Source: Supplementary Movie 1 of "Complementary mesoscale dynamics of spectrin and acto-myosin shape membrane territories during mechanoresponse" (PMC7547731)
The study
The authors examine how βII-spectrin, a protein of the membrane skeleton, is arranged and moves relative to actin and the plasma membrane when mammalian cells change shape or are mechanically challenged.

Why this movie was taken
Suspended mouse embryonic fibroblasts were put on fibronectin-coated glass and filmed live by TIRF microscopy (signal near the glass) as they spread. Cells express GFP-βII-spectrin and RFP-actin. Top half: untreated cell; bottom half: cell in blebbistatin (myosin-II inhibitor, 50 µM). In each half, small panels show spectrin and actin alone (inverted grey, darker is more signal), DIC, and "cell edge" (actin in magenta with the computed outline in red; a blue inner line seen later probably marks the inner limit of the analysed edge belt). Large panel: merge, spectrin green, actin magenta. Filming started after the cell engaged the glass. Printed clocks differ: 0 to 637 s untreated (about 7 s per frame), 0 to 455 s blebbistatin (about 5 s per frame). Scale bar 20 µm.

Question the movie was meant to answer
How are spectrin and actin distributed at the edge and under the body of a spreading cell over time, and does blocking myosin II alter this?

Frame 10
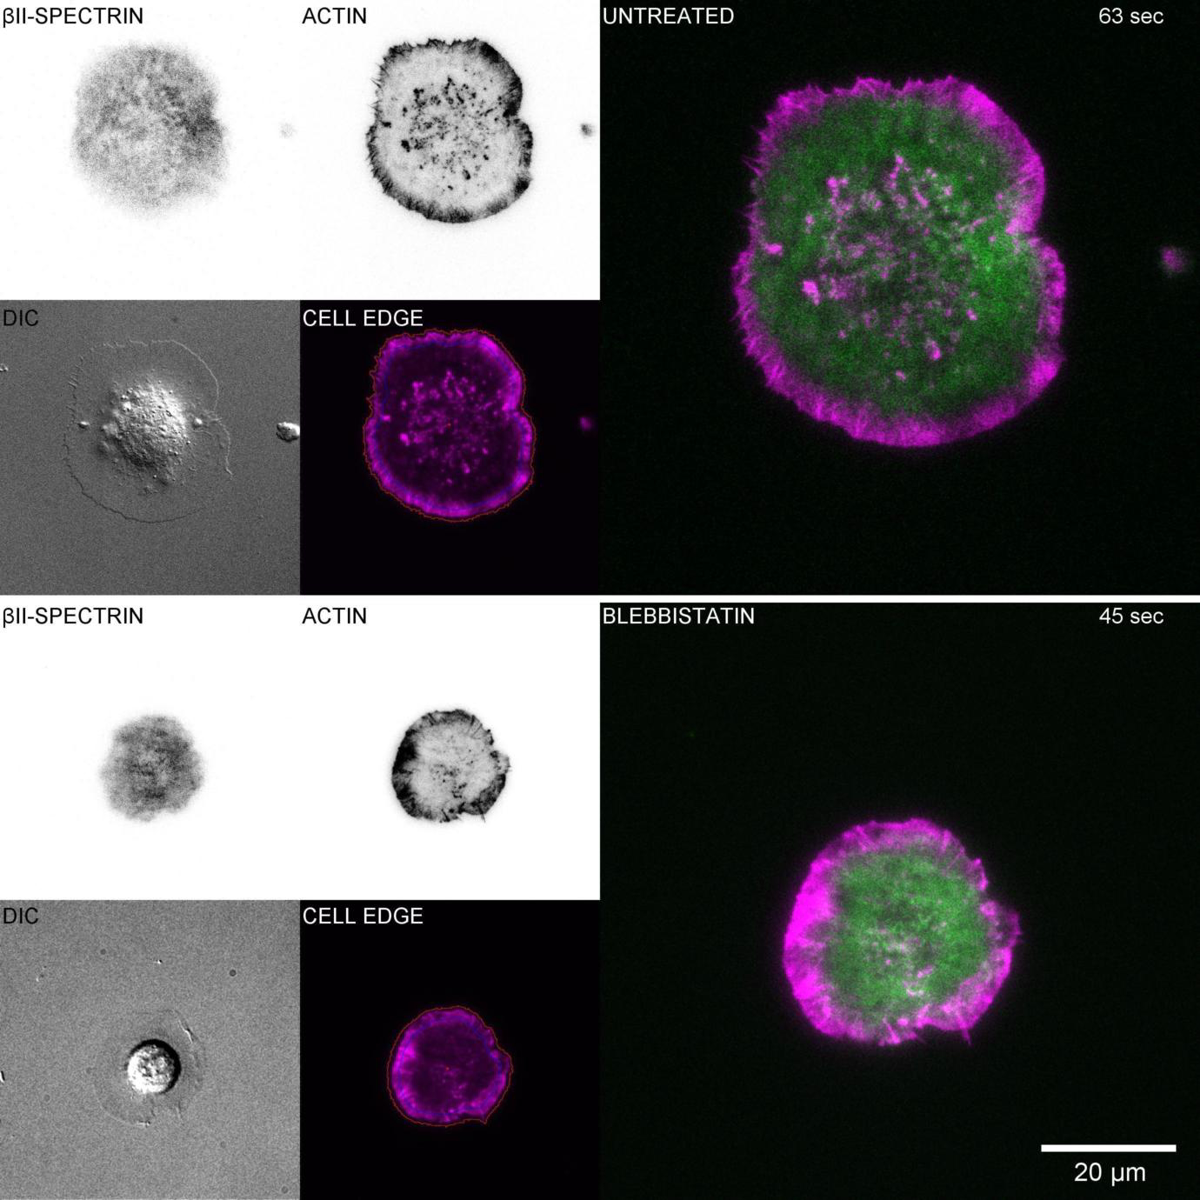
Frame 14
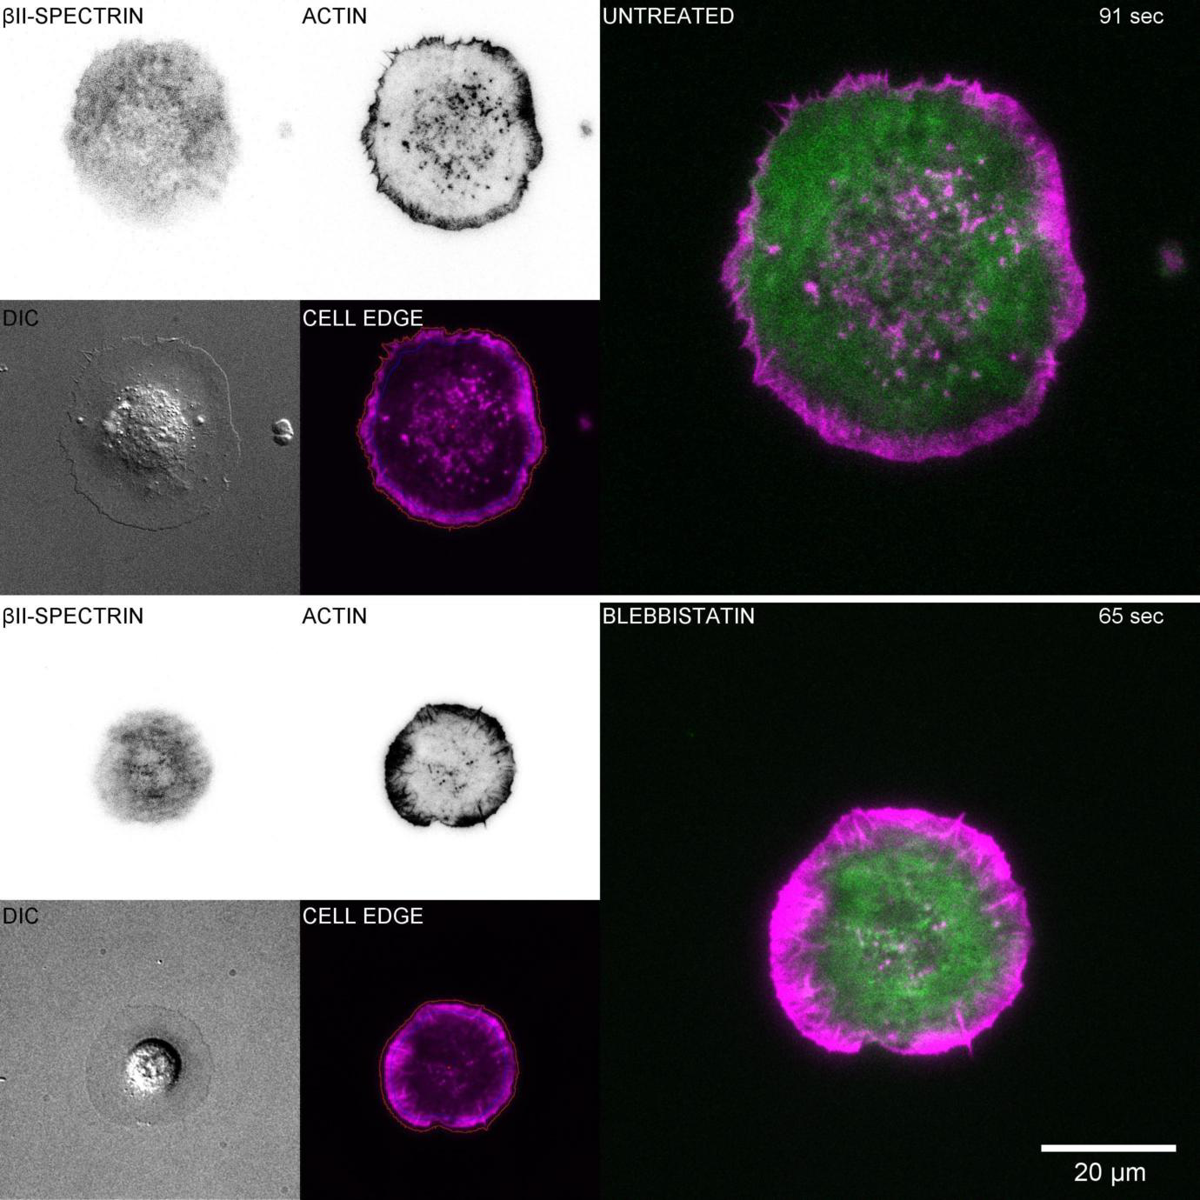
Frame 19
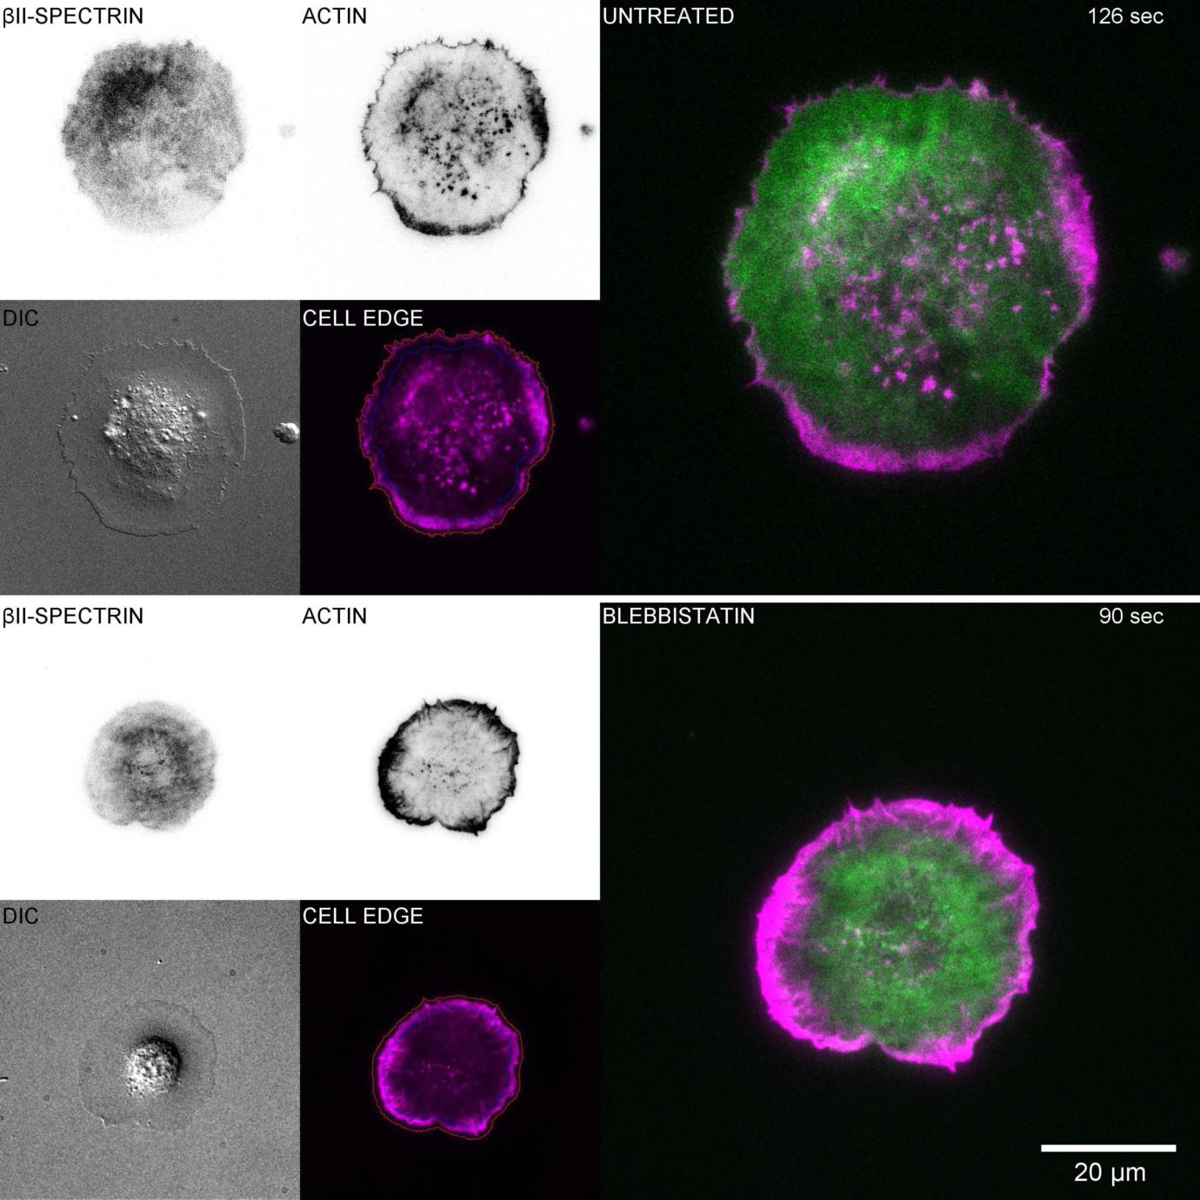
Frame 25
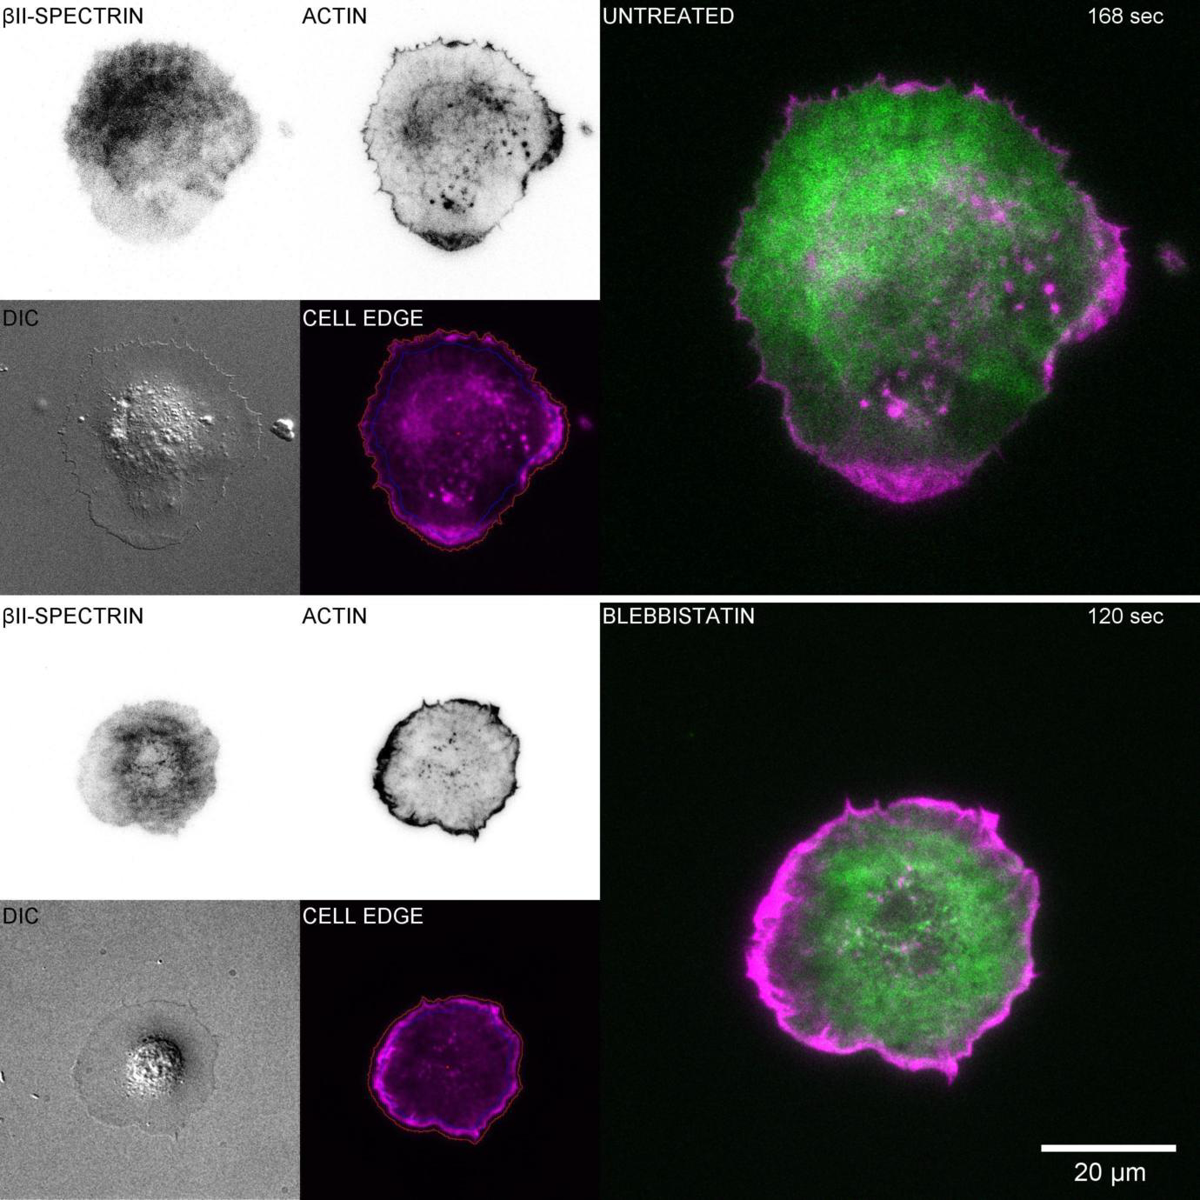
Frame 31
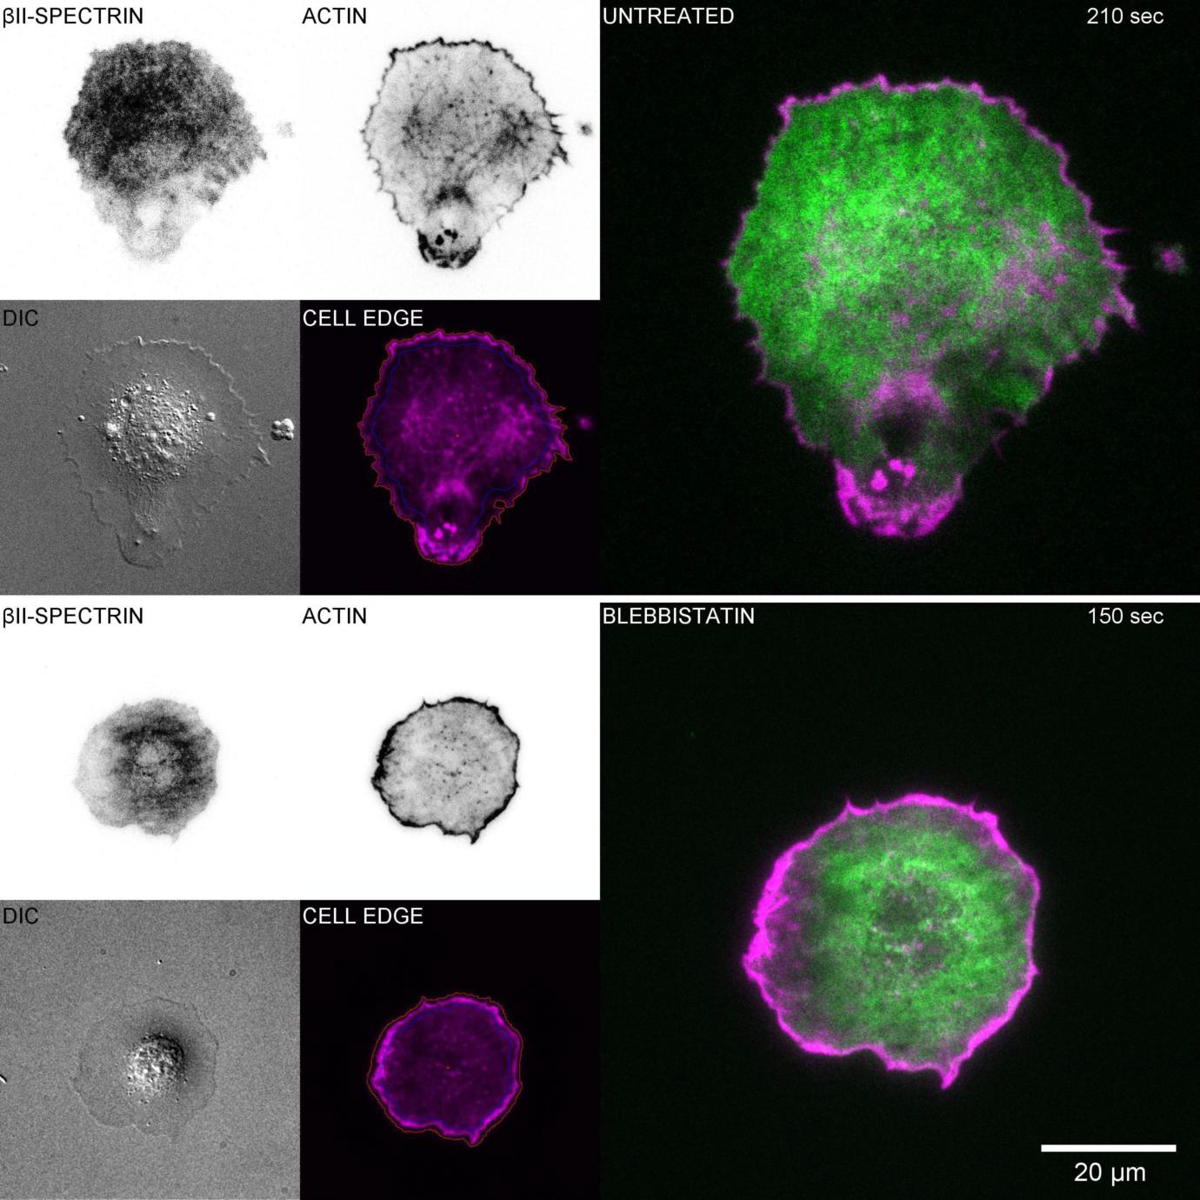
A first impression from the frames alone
Actin puncta disappear as spectrin brightens across the body and survive longest in the two lobes still protruding. Seen: spectrin brightens first behind the stalled shoulder (about 105-126 s), then over most of the body. The puncta, first spread over the centre, become confined to the opposite side and finally to clusters behind the flank and lower lamellipodia; the flank cluster goes when that lobe stops. Inference: puncta and dense spectrin may be mutually exclusive states of the ventral cortex, with a maturation front moving across the cell, either because spectrin consolidation removes branched-actin foci or because loss of foci frees binding sites. A shared cause such as membrane flattening is also possible. The notes treat spectrin rise and puncta loss separately.

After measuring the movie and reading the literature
Actin dots vanish as spectrin brightens nearby
In one spreading fibroblast the membrane-skeleton protein spectrin brightened from one side to the other and the actin dots under the body vanished in the same direction, but spectrin rose just as much beside the vanishing dots as at them, so the two look like parallel effects of one regional change rather than one replacing the other.

A fibroblast spreading on fibronectin first expands evenly, then becomes contractile. Do actin puncta under the cell disappear because dense spectrin takes their place? The decisive tests (spectrin depletion, a membrane marker, more cells) cannot be run here, so cause stays untested.

What is seen, in one cell. Spectrin brightens first in the upper-left shoulder (84 to 179 grey levels, frames 13-25) while flank and lower lobe stay flat from frame 19 to 25. Puncta fall from about 50-59 to 21 by frame 25, the last ones lying toward the flank and lower lobe. Rotating the spectrin map about the cell centre weakens and then reverses the association, so the common direction is real but coarse. Spectrin rose around 45 of 50 losses in frames 14-21, but around only 19 of 42 earlier ones: puncta also turn over without it.

Two corrections. The flank lost over half of its puncta while still advancing. And a refocus between frames 25 and 26 doubles edge sharpness and lifts spectrin; the main front precedes it, the last flank losses straddle it.

Exclusion at the scale of a punctum fails. Spectrin rose 18.6 where puncta vanished and 22.2 at puncta-free spots 2-5 um away (larger at the punctum in 23 of 50). Early on, spectrin was above its surroundings at 182 of 223 punctum observations; bleed-through explains at most about half of this, though no control exists. In the blebbistatin cell both increase together. For exclusion: late puncta do sit in the dimmer part of the body, and spectrin at survivors dips slightly (p=0.052).

The best reading, inferred, is one regional change near the onset of contraction with two parallel effects. The upper-left edge stopped at frame 9 and crept back, and spectrin there climbed steeply from about frame 14. Settling of the membrane onto the glass remains possible: diffuse actin also rises, though not in the same order.

The source paper already shows a spectrin gradient toward retracting sides, remodelling under the body and nodes without spectrin. In what I read it does not analyse loss of the early puncta. Nearest other papers opened: ventral actin spots, actomyosin-driven spectrin clusters, spectrin in invadosomes. None of four other movies repeats the sequence, and Movie 3's untreated cell trends the other way. A modest, single-cell extension of known behaviour.

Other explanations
1. Puncta and dense spectrin exclude each other at the same spot: about 10%. Against: spectrin was above nearby puncta-free spots at 182 of 223 punctum observations (four frames, some puncta counted more than once), about 13% local excess in f1-15 against 0 at random sites; no extra rise where a punctum vanished; spectrin and puncta rise together in blebbistatin. Bleed-through, bounded from the lamellipodium, explains at most about half of that excess, and the excess does not grow with actin brightness, but no bleed-through control exists. For: late on the excess nears zero (0.02, f27-33) and puncta sit in the dimmer part of the body (rank about 0.3-0.4); spectrin at surviving puncta fell slightly (-5.1 against 0.3 nearby, n=31, p=0.052).
2. Membrane or cell body settling onto the glass as main cause: about 25%. For: diffuse actin also rises about 1.4-fold; late lower puncta coincide with DIC bumps beside a hole dark in both channels. Against: actin-haze onset does not follow spectrin onset (rho -0.29) and fold changes correlate weakly (0.24). Needs a membrane marker; not excluded.
3. Refocus artefact: under 5% for the main front, visible by f15-25; it affects late flank values.

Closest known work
PMC7547731 (source, opened) is nearest: complementary spectrin and actin, spectrin gradient toward the retracting side, P2 remodelling. What is left as new: directional loss of the early puncta along that gradient, and spectrin above rather than below its surroundings at early puncta, in one cell.
PMC11231315 (opened, passages): spectrin clusters between stress fibres, formed by actomyosin and dissipated by blebbistatin. Differs: fully adherent cells, no early puncta.
PMC3206032 (opened, passages): ventral F-actin spots and waves, also in mouse fibroblasts. Differs: no spectrin, no spreading transition.
PMC4382279 (opened, passages): alphaII-spectrin in the actin cloud of invadosomes, leaving with actin. Differs: isoform, Src-transformed cells.
PMC4458878 (search result only, not opened): platelet actin nodules in early spreading.

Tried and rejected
Exclusion at single puncta. Spectrin level, rather than rise, predicting loss (rank difference 0.034, p=0.22). Within-frame permutation p-values for rise (p<0.001 in f10-23) not relied on, as neighbours and successive frames are not independent; rotation used instead. The depth-matched random comparison (18.1 against 16.7, n=45) averages all directions and so cannot separate regional from local effects; replaced by nearby puncta-free spots. Actin haze at lost puncta not used, as it may include the punctum. A long gap at f25-26 considered and not needed. First flank-edge measurement was clipped by my mask and repeated.

